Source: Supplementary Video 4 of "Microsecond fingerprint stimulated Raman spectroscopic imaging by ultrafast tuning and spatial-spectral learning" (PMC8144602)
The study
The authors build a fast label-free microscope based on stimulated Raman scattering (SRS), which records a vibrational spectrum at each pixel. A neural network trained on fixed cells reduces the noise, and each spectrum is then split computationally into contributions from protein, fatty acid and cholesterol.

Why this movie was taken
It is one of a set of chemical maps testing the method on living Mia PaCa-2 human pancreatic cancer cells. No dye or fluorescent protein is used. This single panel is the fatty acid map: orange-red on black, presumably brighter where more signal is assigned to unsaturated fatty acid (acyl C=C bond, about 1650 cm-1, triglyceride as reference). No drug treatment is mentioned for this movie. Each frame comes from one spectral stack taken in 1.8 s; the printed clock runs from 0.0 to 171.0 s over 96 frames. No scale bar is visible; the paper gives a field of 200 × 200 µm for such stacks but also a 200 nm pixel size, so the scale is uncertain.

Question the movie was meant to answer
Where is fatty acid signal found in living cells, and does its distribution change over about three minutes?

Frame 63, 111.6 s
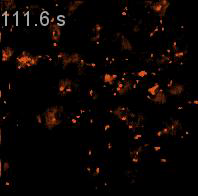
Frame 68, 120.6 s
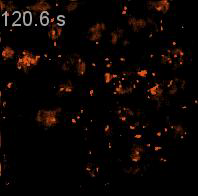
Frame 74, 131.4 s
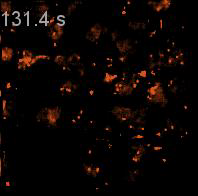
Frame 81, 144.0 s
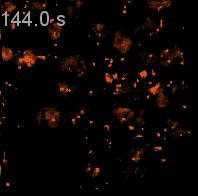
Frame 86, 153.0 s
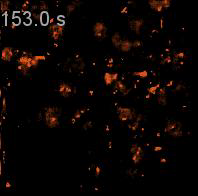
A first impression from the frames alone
Droplet row becomes a smooth lipid-rich arm along a line already marked at the start. Seen: a thin line or row of puncta occupies this course intermittently from the first frames. After about frame 70 it becomes a continuous arm, shortens to a straight rod, and lengthens again near the end. The earlier notes record total 1650 cm-1 signal along it rising by nearly half between 111.6 and 169.2 s, unlike the soft patches, so lipid really increases in this plane. Inference: droplets are loading onto or sliding along a microtubule bundle or thin cell process, or a lipid-lined margin is tilting into focus. Its repeated return to one course suggests a lasting structure.

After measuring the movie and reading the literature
Row of fat droplets becomes a rod
Beside a droplet cluster in one living cancer cell, a loose string of fat spots fills in to a bright rod along the same path over about a minute, while two spots creep inward; more fat signal enters the imaged plane there than sliding along it accounts for, and the cause is untested.

Fat in these pancreatic cancer cells is stored in droplets, and one cell at the upper left holds a dense cluster. A fine chain of spots leads from it to the gap before the neighbouring cell. The first reader saw this chain become a smooth arm and proposed droplets loading onto a track, or a lipid-lined margin tilting into focus.

What moved the droplets cannot be tested here: there is one plane, no label, and the other movies are the same recording. This is one arm in one cell.

The observation holds. The chain keeps one course from the first frames in the unprocessed 1650 cm-1 movie (12 of 12 time windows). In the fatty acid map it is sustained after about frame 73, although it was briefly continuous at frames 43-44 and 54-55. The rise of nearly half is reproduced in the recovered movie from a low starting point; the raw index rises from 68-73 to 83, more than 97-99.6% of equal cell boxes, depending on the baseline.

Two spots creep inward from frame 59 on, and both are found in the raw movie. One is followed into the arm; the other is lost at its outer end. Of 13 tracks in the corridor, five move inward by more than two pixels and none outward, but two of these belong to the neighbour's edge, and such displacements are not exceptional in this field.

The main test of simple sliding came out against it. Raw spot signal on the arm's own side rises from about 1600 to 2300-2600. The wider corridor looks constant in raw only because a spot in the neighbouring cell fades, and it rises in the recovered movie. So fat signal in this plane does increase locally, as the first reader said. The likeliest reading is that existing droplets gather along a lasting cell margin, some sliding and some arriving from another depth, until they cannot be resolved separately. A tilt or local focus shift as the main cause remains a serious rival. A withdrawing margin or microtubules could drive the sliding; the margin and spot positions correlate only weakly.

The paper says droplets are highly dynamic and points to these videos, but Fig. 2, including its live-cell panels, does not show the arm. Directed droplet motion and progressive contact are already described by SRS (PMC13400741), and droplets in thin bridges by CARS and dyes (PMC4476149). What is left is a single, ordinary example. No spot was followed across the gap, so passage between cells is unsupported.

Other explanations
1. Arm tilting or shifting through focus as the main cause (about 33%). For: one plane; in-plane signal rises on the arm's side; spots appear and vanish abruptly; the course already existed. Against: two spots shift sideways; field mean and lateral position stable, but local depth is unmeasured.
2. Denoising or unmixing as main cause (about 4%). Against: raw shows course, rod and rise. For: the network enlarges the rise (about +50% against +15-22%) and map blocks exaggerate smoothness.
3. New lipid made within a minute (under 3%): no direct test; droplet entry is simpler.
Mechanisms of movement, not separable here and possible under the best reading: (a) withdrawing cell margin carries the droplets: protein in the gap goes about 17, 50, 30 over time, but spot and edge correlate weakly (rho 0.32, autocorrelated); (b) microtubule transport: one-way fixed course, but slow and no label. Neither is shown.

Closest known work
PMC13400741 (opened, passages), nearest: label-free 3D SRS tracking of droplets in living HeLa cells; directed, Brownian and confined motion; directed runs reduced by microtubule disruption; progressive droplet contact over 326 s. Same: SRS droplets moving directionally and coming together. Left over here: a row along one cell margin filling into a rod, in one plane, n=1.
PMC4476149 (opened, passages): droplets move both ways in tunnelling nanotubes of endothelial cells; CARS identification in fixed cells. Same: droplets in a thin process. Differs: here no tube is shown.
PMC3692517 (opening of abstract only): droplet clusters near the microtubule organizing centre in perilipin-expressing lines.
PMC8144602 (source, passages): general droplet dynamics only.

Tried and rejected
- My earlier claim that corridor signal is conserved: withdrawn. It needed the neighbouring cell's fading spot, and fails on the arm's own side and in the recovered movie.
- Both spots settling in the arm: narrowed. Only A (1 of 2) is followed into it.
- Purely a network artefact: rejected by raw.
- Lateral drift or field-wide brightness change: rejected; local focus not excluded.
- Export from the cluster: raw cluster excess flat (6504 first, 6618 last) and 0 of 13 tracks outward.
- Spot tied to cell edge: weak correlation only.
- Raw coverage of the arm was saturated by noise (0.8-1.0) and discarded.
- Exceptional motion: no. A's displacement is ninth of 229 tracks; 20 tracks in the field go left and 29 right by >2 px.
- Uniqueness: other rods exist, e.g. at (136,137) in all 6 windows and (161,23) in the last 2.

